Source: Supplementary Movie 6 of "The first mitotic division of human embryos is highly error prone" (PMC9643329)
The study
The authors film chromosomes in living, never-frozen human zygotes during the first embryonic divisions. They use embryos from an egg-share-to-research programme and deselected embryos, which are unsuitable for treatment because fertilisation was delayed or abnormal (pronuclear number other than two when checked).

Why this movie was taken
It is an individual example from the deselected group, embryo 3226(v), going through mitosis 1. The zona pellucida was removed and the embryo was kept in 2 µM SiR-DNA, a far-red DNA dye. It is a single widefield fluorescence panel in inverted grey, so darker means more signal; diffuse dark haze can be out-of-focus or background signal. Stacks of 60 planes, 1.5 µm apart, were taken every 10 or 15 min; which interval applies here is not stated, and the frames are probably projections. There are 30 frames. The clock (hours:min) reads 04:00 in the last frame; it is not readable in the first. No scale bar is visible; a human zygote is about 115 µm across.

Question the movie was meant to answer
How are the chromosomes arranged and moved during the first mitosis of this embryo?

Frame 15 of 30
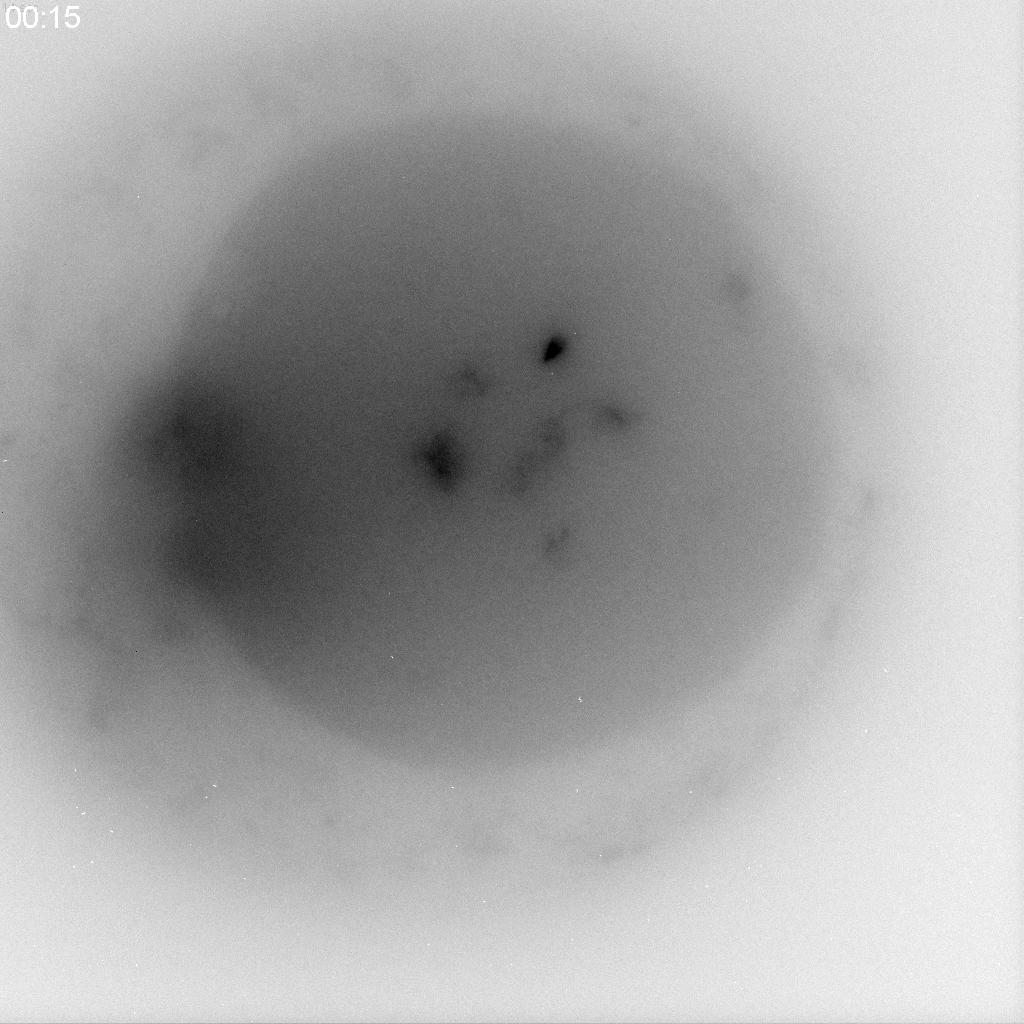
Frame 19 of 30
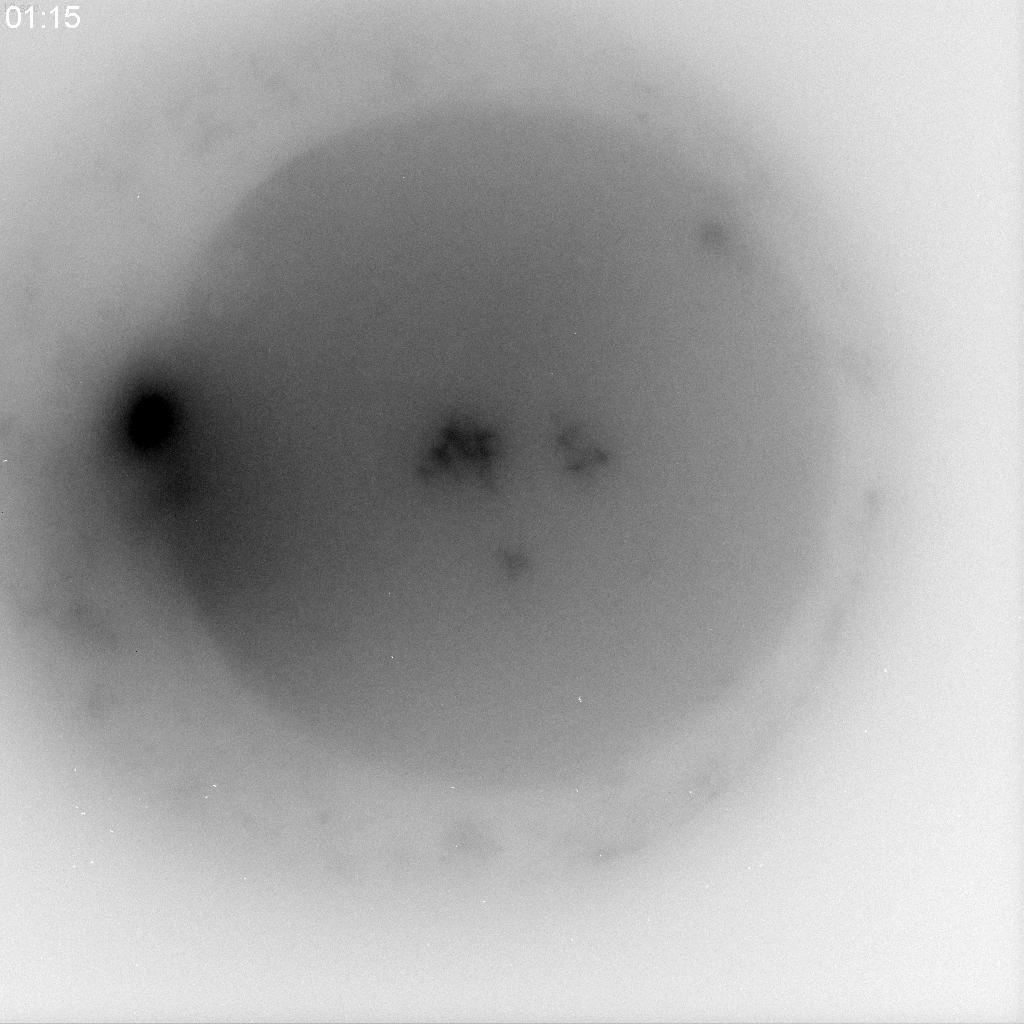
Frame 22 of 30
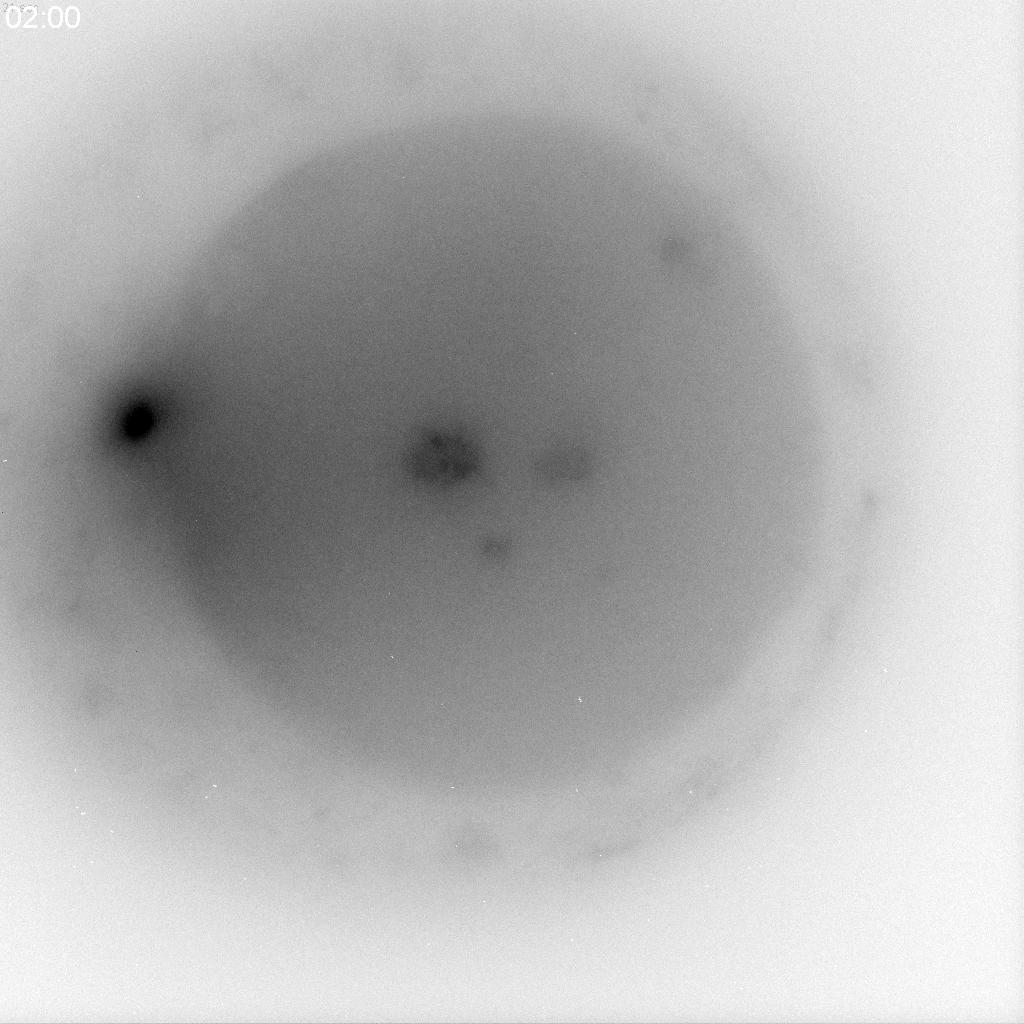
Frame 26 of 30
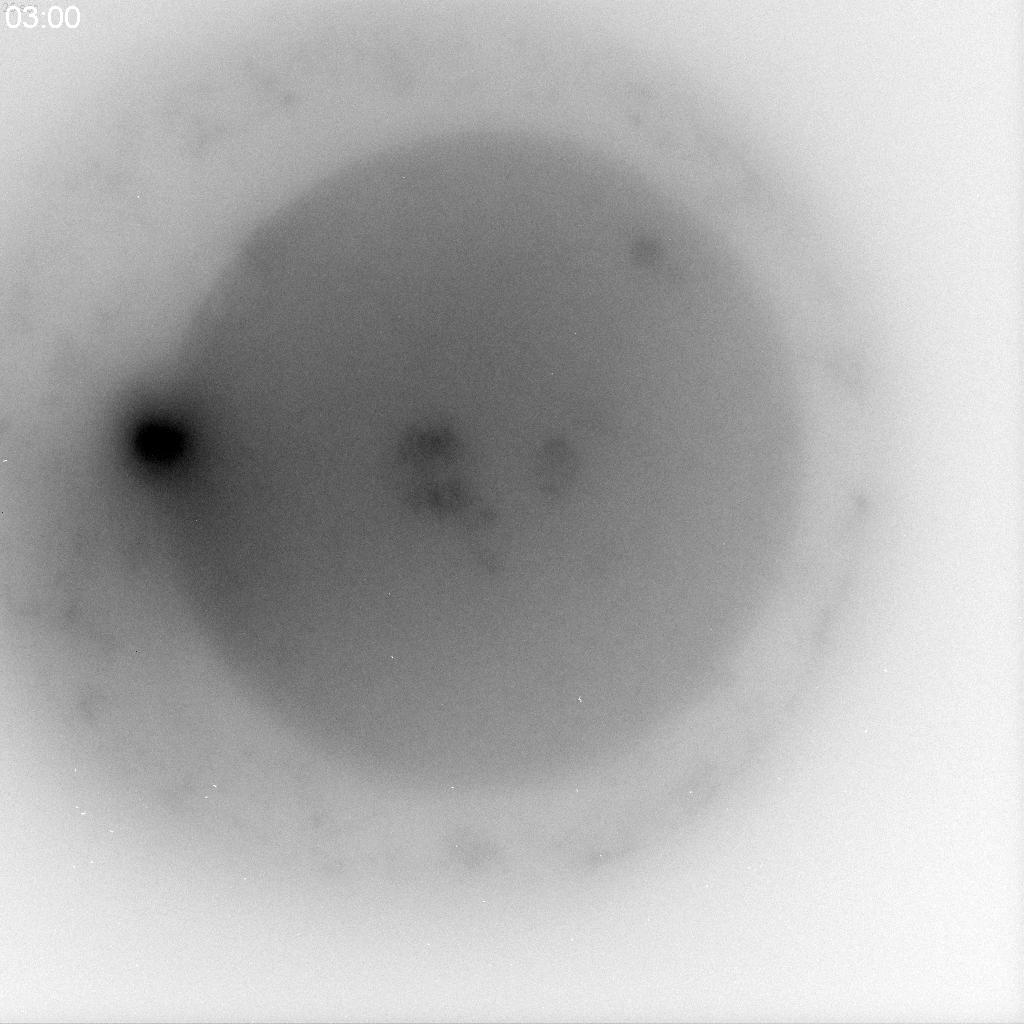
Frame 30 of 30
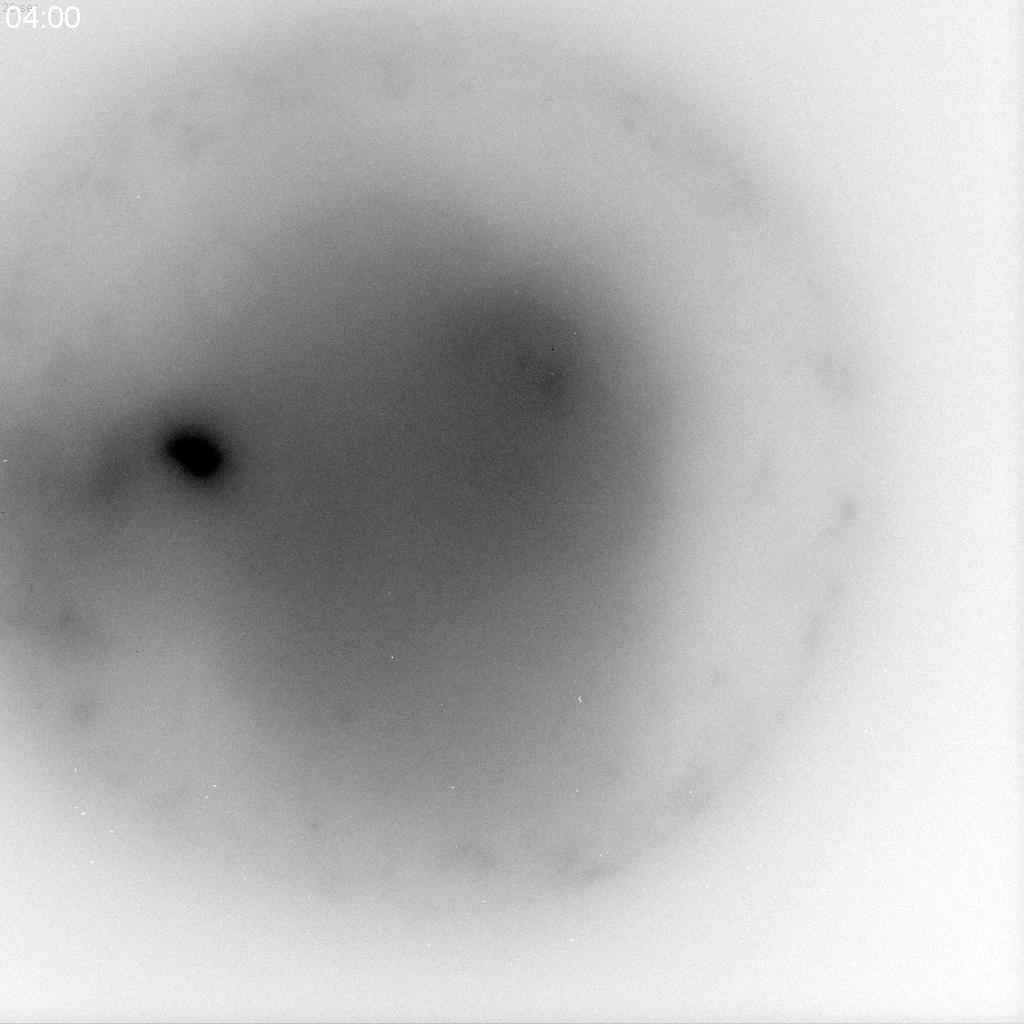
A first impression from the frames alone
Two ununited chromosome groups about 20 µm apart start anaphase almost together and along parallel axes. Seen: the two groups stay apart from about 00:45 to 02:45. Both then change within one or two 15 min frames: the dense group splits at 03:00, and the neighbour lengthens at 03:00 and shows two ends at 03:15, along nearly the same axis. Established knowledge: anaphase is triggered by a diffusible APC/C signal, and separate spindles in one cytoplasm can share it. Inference: timing and orientation are both set cell-wide, although chromosome gathering is local. The background does not predict a shared axis. Cell shape, a common cortical cue or shared poles could set it. One broad spindle with two chromosome fields is the main alternative.

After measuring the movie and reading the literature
Separate chromosome groups in one zygote divide side by side
In one abnormally fertilised human egg, two chromosome groups about 20 µm apart never joined and split within about one 15-minute frame of each other in similar projected directions, the fainter one later; the authors already show and label this.

What decides this case was not imaged: there is no tubulin, no pole marker and no 3D stack, and frames are 15 min apart. Two spindles, a shared trigger and a cell-wide orientation cue are therefore inferences from chromosomes in 1 of 1 embryo.

What is seen agrees with the first reader, with one correction. In this deselected zygote, chromosomes released at pronuclear breakdown gather into a large left and a smaller right group, whose centres stay 122-128 px (about 20 µm) apart in frames 22-25. They never join. At 03:00 the left group is split, while the right is taller but has no gap; by 03:15 the right has two ends. By 03:30 the left daughters are 135 px apart and the right 86. 'Almost together' should read 'left first, right within about one frame'. Projected axes differ by about 12°, then 7°, then 3-5°.

Two separate bipolar spindles fit best, about 75%. Daughters do not converge on common poles in frames 27-28, and onset and elongation differ. A broad spindle with unfocused poles remains possible. Evidence against a set orientation also counts: random axes agree this well in projection 8-14% of the time, the cell was nearly round before anaphase, and a faint patch beside the right group at 03:00 could make its axis oblique. The movie probably covers a limited depth, since the upper polar body fades in it but not in the published projection.

None of five other movies opened shows a separated pair; Movie 5 has overlapping plates.

The paper already reports the finding. Fig. S2b shows this embryo with a separated dual spindle, left anaphase before right, lagging chromosomes, four nuclei and a side-by-side schematic. Fig. S3a classes it as dual spindle, and a referee called the two parallel. PMC8563290 describes distant working dual spindles in cattle and parallel segregation by aligned spindles in mouse. PMC9528162 shows that synchrony can fail.

The one thing not found in the passages read is a small third mass that joined neither plate. It may split in the same interval, but one spot is missing in frame 27 and the authors call the other a lagging chromosome. That is a weak lead. The finding is real, already reported, and scores low.

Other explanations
1) One broad, unfocused spindle with two chromosome fields, about 18%. For: coplanar plates, parallel axes, low-aspect-ratio dual-looking human spindles (PMC11199590). Against: wide gap with no visible chromosomes, onset offset, unequal elongation. Untested: poles.
2) Linked multipolar spindle, about 5%. For: 3PN label in Fig. S2b, third mass. Against: two near-parallel directions and no chromosomes between the groups.
3) Artefact of projection, focus or repeated frames, about 2% for the splitting itself. Against: consecutive frames all differ, and the published full projection shows the same splitting. Focus could still distort the 3D angle, brightness and apparent right-group onset.
4) Parallel axes by chance: 8-14% for random projected axes; compatible with the main explanation and open at n = 1.

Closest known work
PMC9643329 (source, opened): same embryo, same finding, left-first onset stated. Nearest, and nothing in the main claim is left as new.
PMC8563290 (opened): bovine zygotes with distant dual spindles 30-65 µm apart that segregate chromosomes, with asynchrony mainly at nuclear envelope breakdown and rarely later; it also states that in mouse zygotes two spindles align their axes and segregate in parallel. Same: separate spindles, parallel segregation, mild asynchrony. Differs: species, tubulin imaged; the mouse alignment is between adjacent spindles, not ones 20 µm apart.
PMC9528162 (opened): bovine zygotes with private parental spindles; in one, spindles formed 50 min apart and one never entered anaphase, so synchrony is not obligatory.
PMC11199590 (opened): human zygotes with low-aspect-ratio dual-looking spindles; no separated pair in the passages read.
Fused-cell work on two spindles in one cytoplasm is a recalled lead only; searches did not find it.

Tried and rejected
Cell shape as the orientation cue: ellipse ratio 1.01-1.03 in frames 20-26, and 1.18 with a vertical long axis only in frame 27, after left onset, so no prior shape cue is seen; fits in frames 28-29 are unreliable (38 and 35 of 60 points). Shared-pole convergence: not seen in frames 27-28, but weak against an unfocused spindle. Third mass splitting: one spot missing in frame 27. Polar-body fading as biology: rejected, Fig. S2b retains it. A delay finer than one frame: not resolvable.

